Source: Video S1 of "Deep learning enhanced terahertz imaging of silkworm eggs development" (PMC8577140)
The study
The authors image silkworm eggs (Bombyx mori, diapause eggs resuming development at about 20–22 °C) without opening them, using transmitted terahertz (THz) waves, and test whether a neural network can tell the development day from the images.

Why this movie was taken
It shows the inside of eggs at different development stages. A 4.3 THz quantum cascade laser beam passes through one egg on a plastic holder onto a THz camera (9 frames per second; resolution about 300 µm; effective field about 10 mm across). There is no stain or genetic marker: pseudocolour reports received THz intensity. The large central disc is the THz light spot; the egg, which absorbs strongly, is the red area near its middle. A "+" is the software's centring mark. Printed labels give the day: Day 1 is 8 days before hatching, Day 8 less than 24 h before. Single panel, no scale bar. It is not stated whether one egg is followed throughout, or how long each clip lasts.

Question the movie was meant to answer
Does the appearance of the egg in THz images change with development day, and if so, how and when?

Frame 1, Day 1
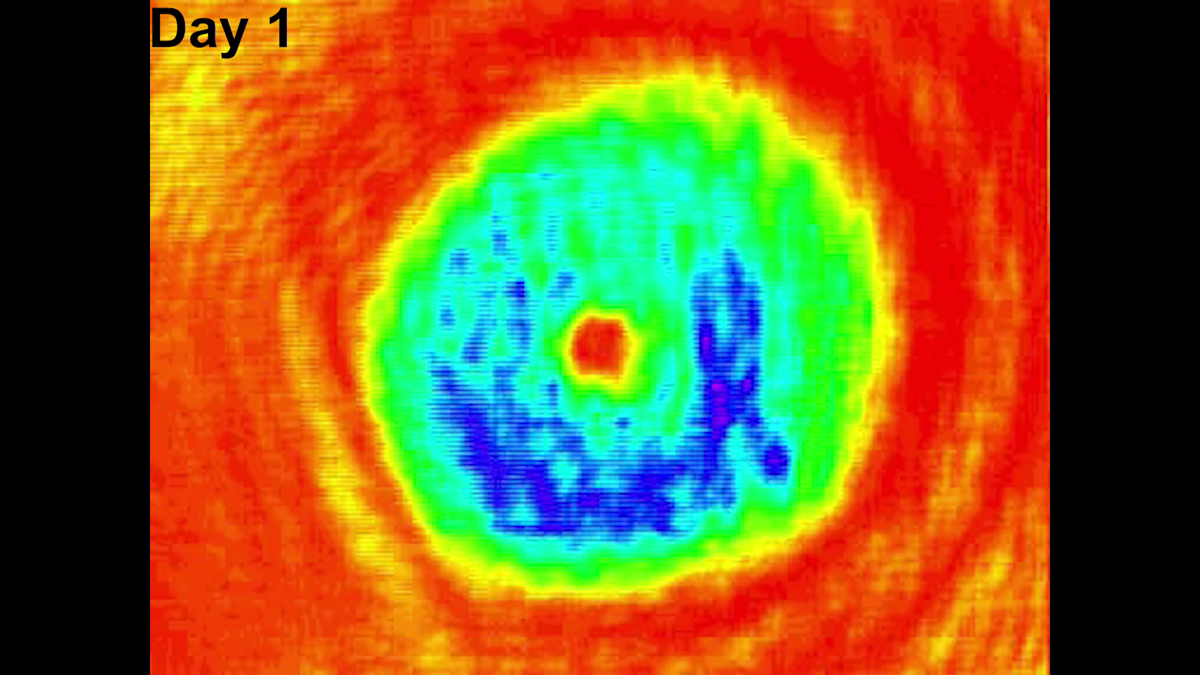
A silkworm egg is a sealed, millimetre-scale system: a protein chorion, perforated by fine air channels, encloses the serosa, the yolk cells and the embryo. The chorion lets oxygen in while limiting water loss, and the yolk supplies lipid, protein and carbohydrate. In diapause the embryo waits as an arrested germ band. From other work on *Bombyx*, prolonged cold ends that arrest, sorbitol is converted back to glycogen, and warmth lets growth resume: appendages form, the embryo turns over (blastokinesis), organs and air-filled tracheae develop, and the larva finally consumes the remaining yolk.

Liquid water absorbs terahertz radiation strongly, so the beam probes how much wet material lies in its path and how it is distributed. The experiment asks whether this changes as yolk becomes larva.

On Day 1, eight days before hatching, the egg is one compact absorber, blocking the beam almost evenly across its centre, with transmission rising at its edge. That fits a water-rich egg still filled largely with yolk around a small embryo, although at about 300 µm resolution neither can be distinguished. The graded rim is probably blur and diffraction rather than chorion, and the patchiness outside the egg belongs to the beam. This single frame cannot show whether the embryo is growing.

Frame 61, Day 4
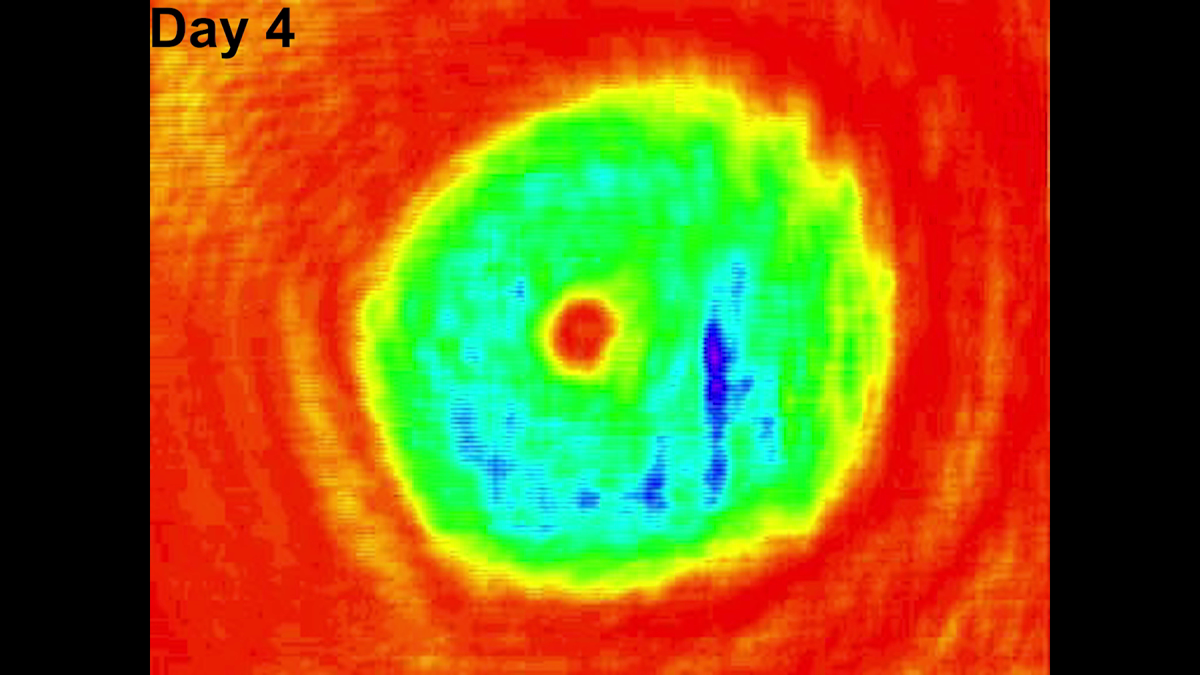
From Day 1 to Day 4 the egg stays a single, compact absorber: its centre blocks the beam throughout and no clear zone opens inside it, so no large air-filled path right through the egg is evident. From other work on *Bombyx*, the germ band is segmenting, growing appendages and approaching or entering blastokinesis around this stage. None of that is visible here, probably because yolk and embryonic tissue are both wet, and turning one into the other inside a sealed chorion only moves material around. The contrast is also saturated: at 4 THz, water absorbs more than 99.7% of the beam within 0.1 mm (PMC7595166), far less than the thickness of an egg, so both the embryo's rearrangement and a modest water loss would be hidden.

The absorber looks about a fifth larger in area and slightly rounder by Day 4, but the rigid chorion does not grow. The surrounding beam weakens between Days 2 and 3, which makes the rim look darker and the egg larger, and remounting or a different egg could explain the shifted position. Each day is represented by one repeated still image, so small differences in the rim cannot be read as development.

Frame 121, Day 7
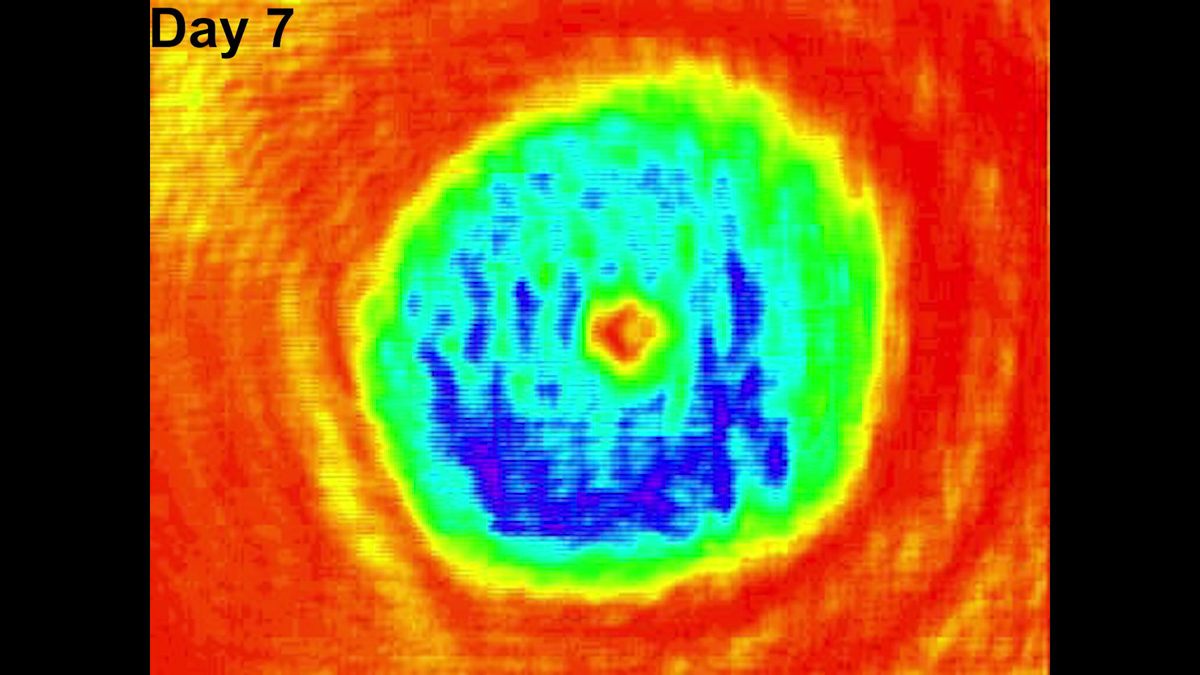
The egg stops looking like an even block between Days 5 and 7, but the cause is uncertain. On Day 5 it is still compact, with at most a faint central lightening. A small, more transmitting spot appears inside it on Day 6, and by Day 7 this is a larger, off-centre patch within a smaller absorbing area.

In other work on *Bombyx*, the embryo at this stage has turned over, is curled into a nearly complete larva and is using up the yolk. A slightly thinner layer of wet embryo or yolk would not show, because at 4 THz a tenth of a millimetre of water already blocks the beam (PMC7595166). A real window needs an almost water-free path, such as a gas-filled gap beside the larva. Otherwise, waves bending round the egg's edge could brighten its centre, and the egg's position or tilt in the uneven beam could make the patch lopsided.

The beam brightens between Days 5 and 6, which inflates that step, but it changes less from Day 6 to Day 7, while the egg keeps changing. In another recording from the same study, eggs labelled Days 1 to 5 already show pale centres and notches, so such a patch is not by itself a sign of late development. With one still image per day, a different orientation or egg remains possible.

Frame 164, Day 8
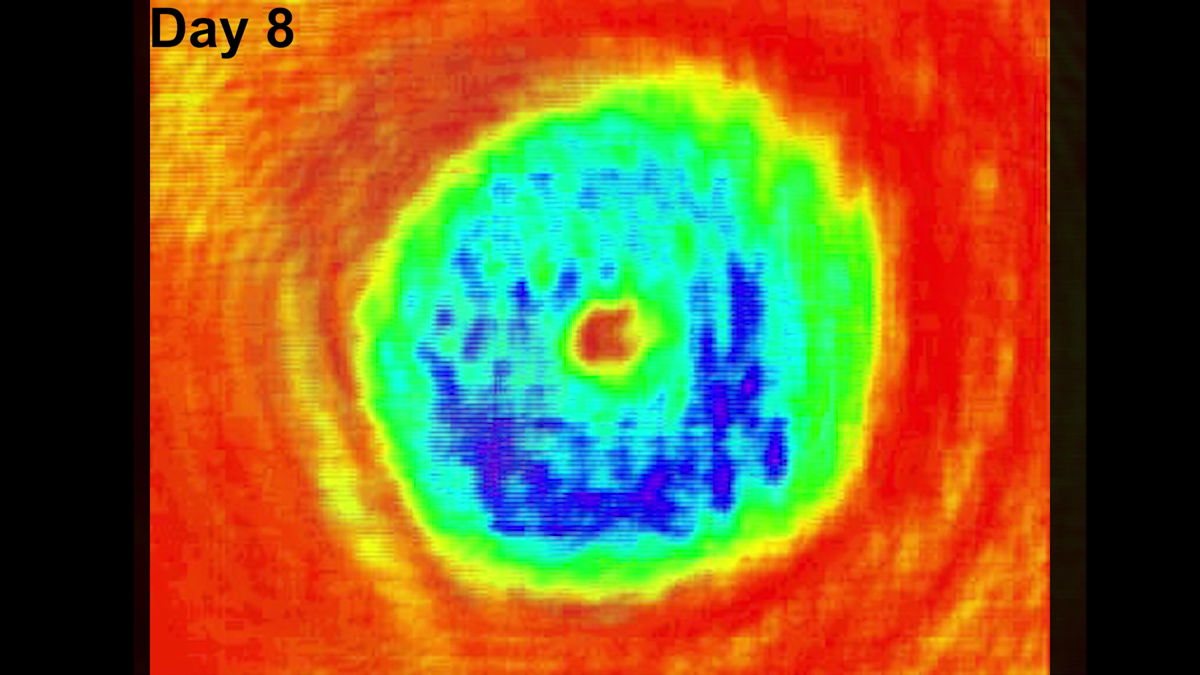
Less than a day before hatching, the egg's more transmitting patch, enclosed on Day 7, opens onto its margin and leaves a C-shaped absorber. Each day is a single still image held on screen, so the movie compares two snapshots and could not show the larva moving even if it did. The surrounding beam is no brighter overall than on Day 7, so illumination alone does not explain the clearer notch.

In other work on *Bombyx*, the nearly finished larva lies curled inside the chorion, its tracheae fill with air, and it swallows remaining yolk and serosa before chewing its way out. The C could reflect wet tissue beside an emptier or air-filled space. However, notched absorbers also occur under Day 1 to Day 5 labels in another recording from the same study, so orientation and diffraction are equally open explanations. An egg only a few resolution elements wide cannot reveal a larva's outline, and no chorion breach is resolved.

Across this series, the egg looks compact until about Day 5, then clears locally over Days 6 to 8. The last frame's haze is a video fade.

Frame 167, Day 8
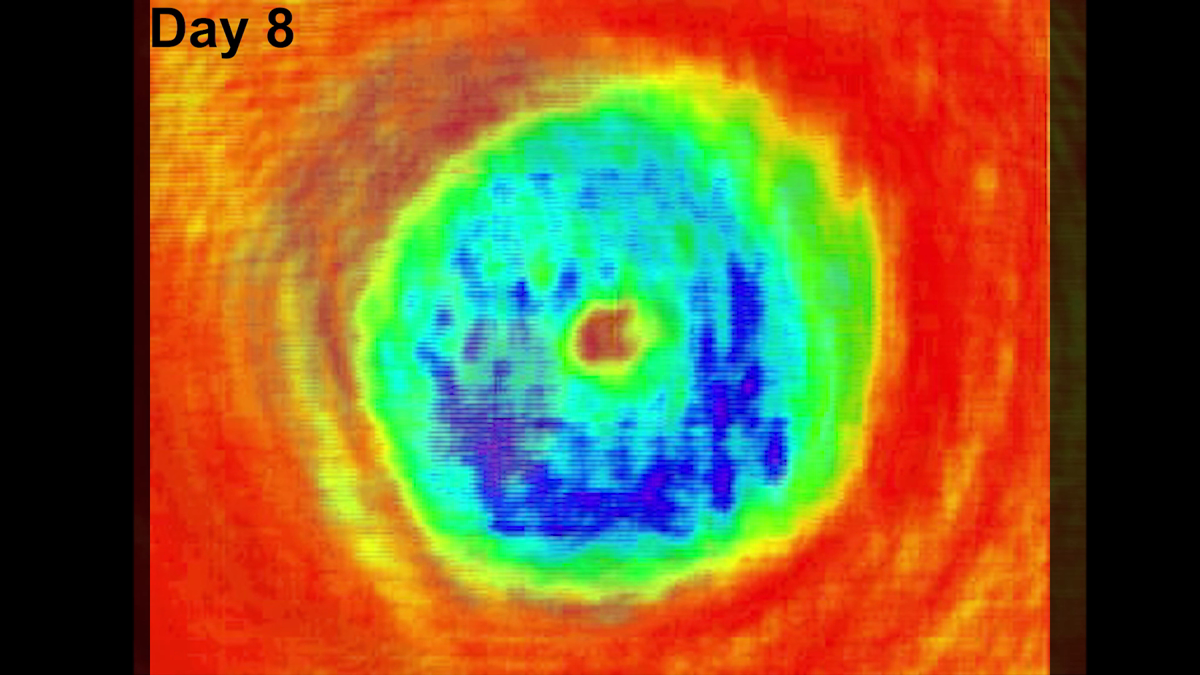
The egg shows no biological change here, and none could be seen: the Day 8 egg is one still image held on screen while the video dissolves. The C-shaped absorber therefore keeps its outline without telling us whether the larva inside is quiet, and nothing indicates that it has broken through the chorion or hatched. The growing haze is patchy because another picture is being blended in, so local dulling of the egg or the beam around it is not water loss or tracheal air-filling.

In other work on *Bombyx*, a larva this close to hatching can move its head and mouthparts inside the shell. Such movements would need a live recording, and would probably still be too small to register at about 300 µm resolution. The evidence for development remains the difference between days, with the reservation that different eggs or orientations may contribute.

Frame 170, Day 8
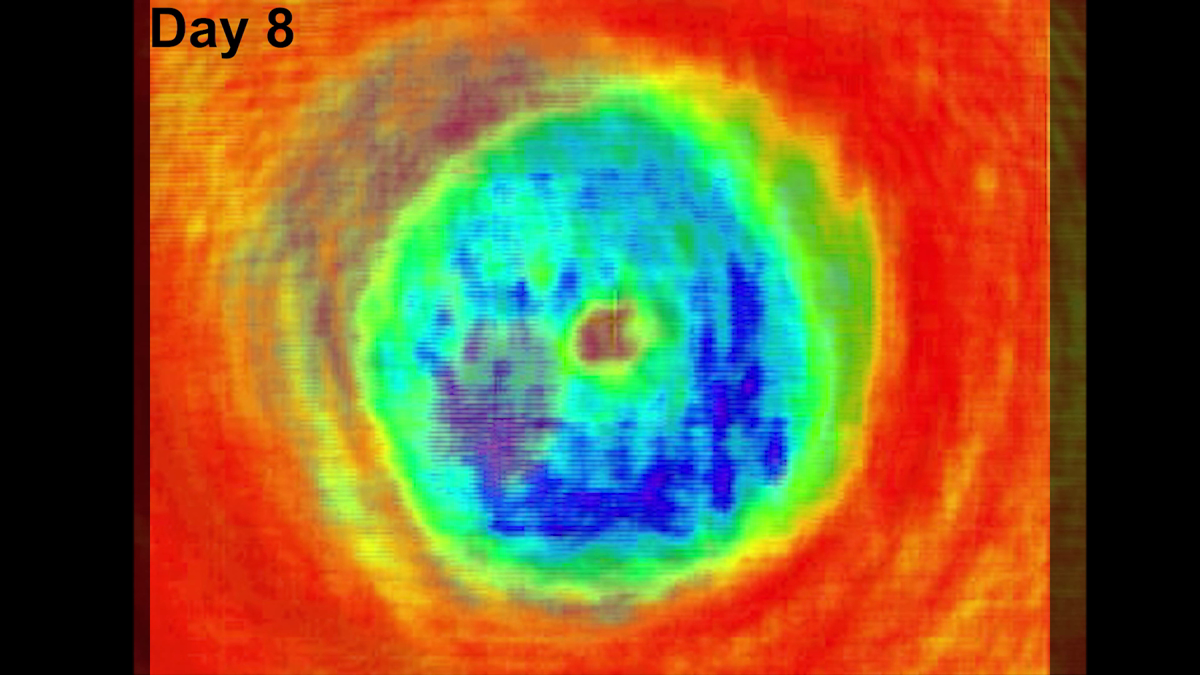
The egg does not visibly change: the wet, absorbing tissue keeps its C shape, and the clearer space still opens on the same side. This says nothing about the larva's activity or the speed of tracheal filling, because the egg is the same still image fading out, not a live view. Its constancy also cannot show whether the Day 8 pattern would recur in a second exposure or another orientation.

The haze beside the egg is gathering into a compact, more absorbing patch while the egg itself stays intact. It belongs to the picture being blended in, so it is not fluid leaking from the chorion, but it is still too faint to identify.

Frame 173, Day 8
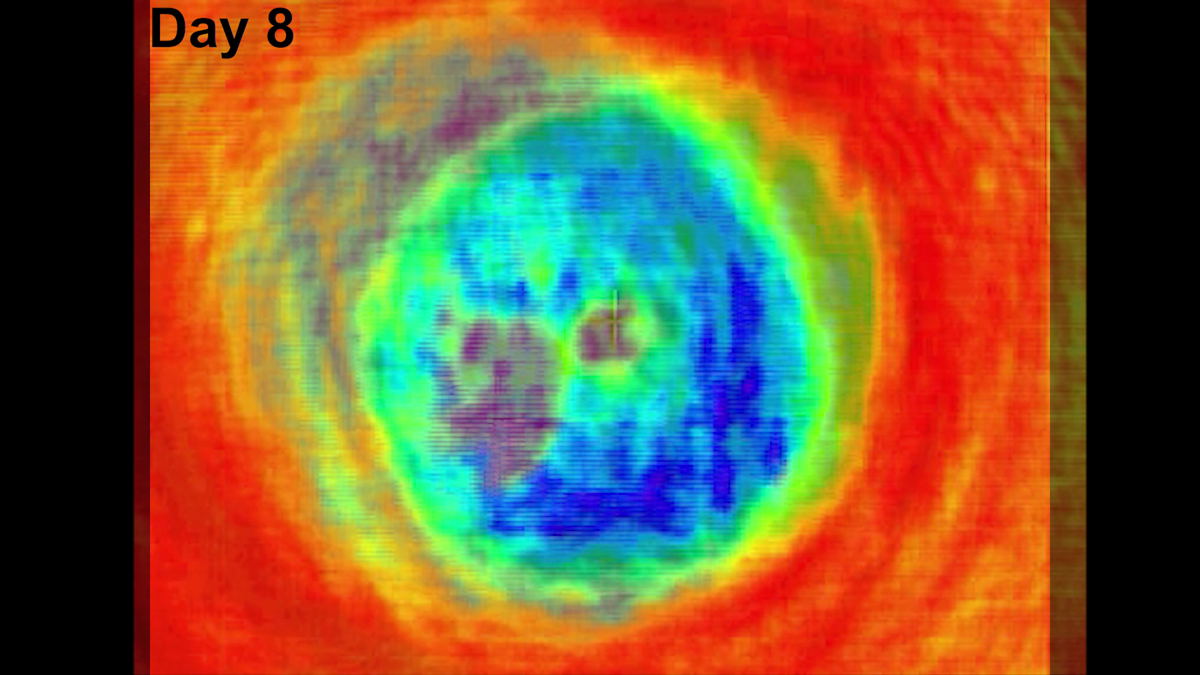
The egg again shows no biological change: its wet tissue keeps the same C shape, with the clearer space opening on the same side. Its duller tone comes from the dissolve, so it does not indicate water loss or tracheal filling.

A second absorbing shape is emerging beside the egg, and it should not be read as a larva leaving the shell or fluid leaking from it. It grows stronger together with a second, displaced beam outline while the egg stays intact, so it belongs to the incoming recording. It begins as a compact mass, and near the end its upper side spreads outward, more than fading alone would produce, so the specimen may already be moving. Strong absorption suggests water-rich tissue, and it looks larger than this egg. Newly hatched *Bombyx* larvae are about 3 mm long, so a folded hatchling is a possible guess, though the blend is too incomplete to identify it.

This is a separate recording, so any difference from this egg would not show hatching taking place.

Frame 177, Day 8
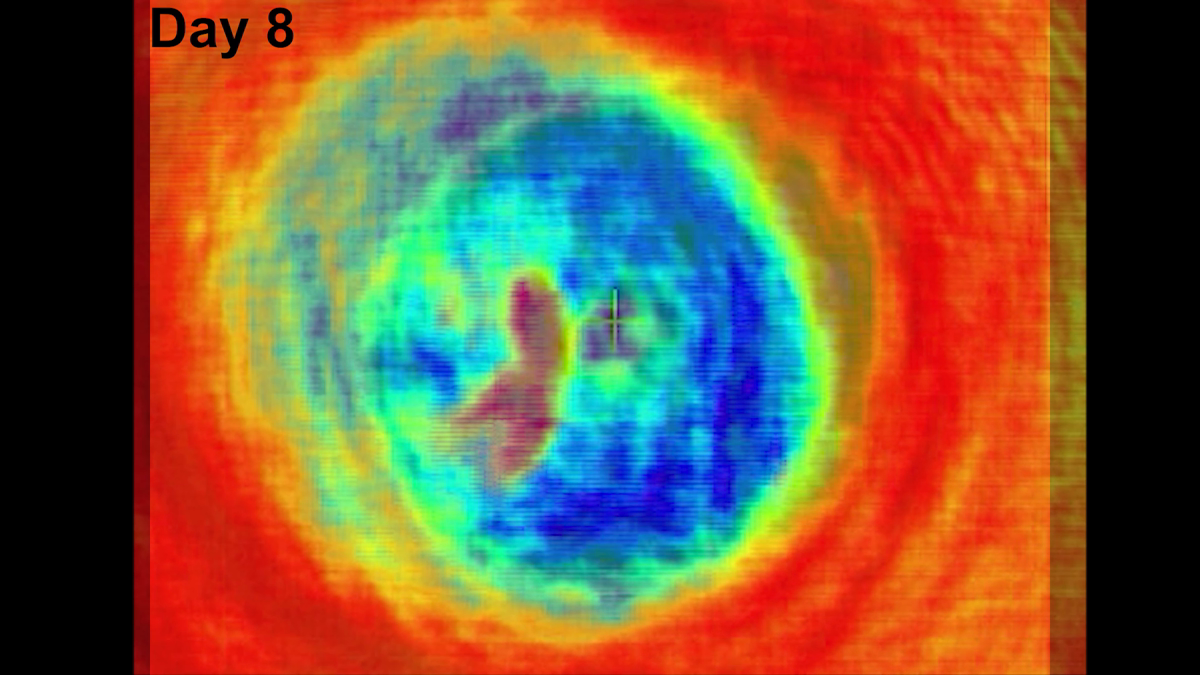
The larger absorber beside the egg is now changing posture, which makes a newly hatched larva its most likely identity. It unfolds: its upper part goes from a broad, compact mass, through a bend to one side, to a narrow process reaching away from the lower body, while the lower part stays almost still. A dissolve can change an object's strength but not bend it.

The larva is probably swinging or straightening one end while gripping with the other. A caterpillar's body-wall muscles probably do this by working segment by segment against pressurised haemolymph, and that water would also explain the strong absorption. Midway, the upper part looks forked, but one prong matches texture in the fading egg picture, so it is probably not a limb. Head and tail cannot be told apart.

The egg beside it only fades, without visible change. Hatching itself was not recorded, and this larva need not come from that egg.

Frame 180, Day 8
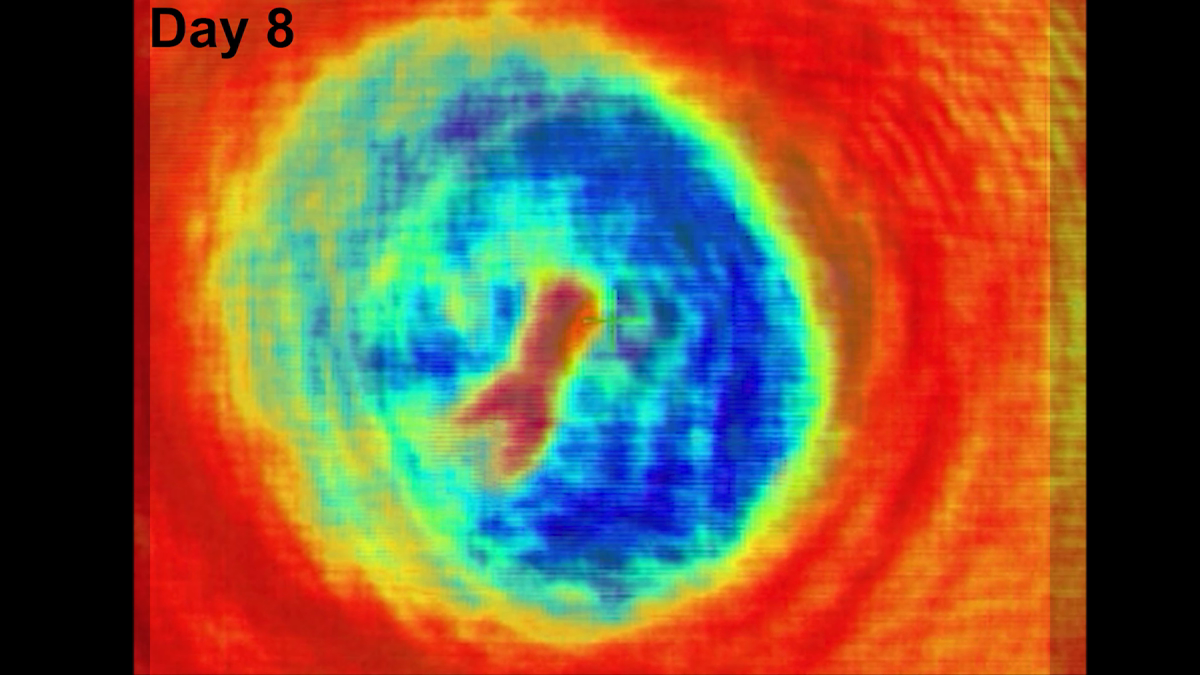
The larva bends again: its free upper end swings sideways by about its own width, while the lower body stays in place. That pattern fits a caterpillar gripping with one end and moving the other. Longitudinal muscles along one flank probably shorten while the opposite flank lengthens, with pressurised haemolymph keeping the body firm. In other caterpillars, abdominal prolegs grip the surface while the thoracic legs explore and test it (PMC12015574), so the moving end is probably the head, though no head is resolved. The two-toned, widened tip is the larva's body seen over the egg's fading rim, and the later strengthening comes from the dissolve.

The lower end stays forked through the swing. It could be bent hind body, an attached shell or a second larva.

The larva only appears to reach toward the fading egg, because the two belong to superimposed recordings.

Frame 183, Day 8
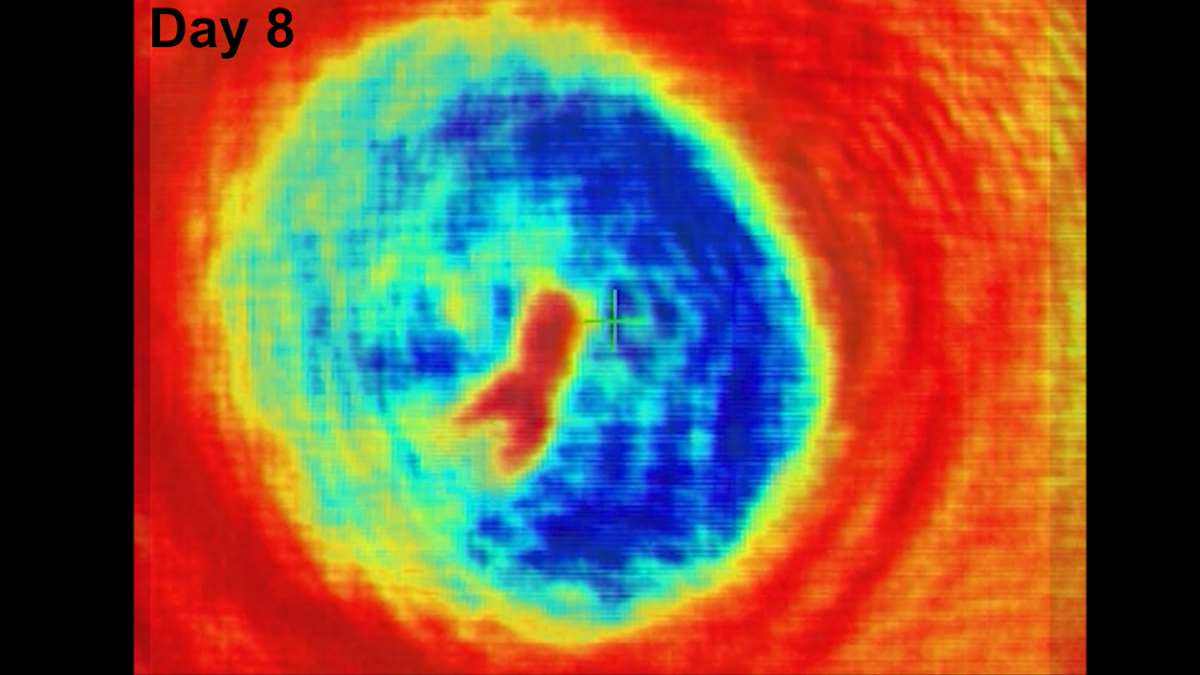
The larva draws its free end back slightly and brings it a little more upright, while its forked lower body stays in place. The visible body shortens by roughly a tenth, about one resolution element, so the movement is small. The band of tissue lost along the free end's flank is part of this shift, because a body holding the earlier pose would still cover that strip. Front segments may be contracting, or the head and thorax lifting; haemolymph pressure probably keeps the body firm in either case.

With the overlay nearly gone, the larva absorbs strongly along its whole length, as expected of a water-rich body with no air space large enough to resolve. The fork sharpens, so it belongs to the larva's recording, though a bent hind body, attached shell and second animal remain possible. If the bright disc spans roughly the stated 10 mm field, the body is about 3 mm long, which supports the newly hatched larva suggested earlier.

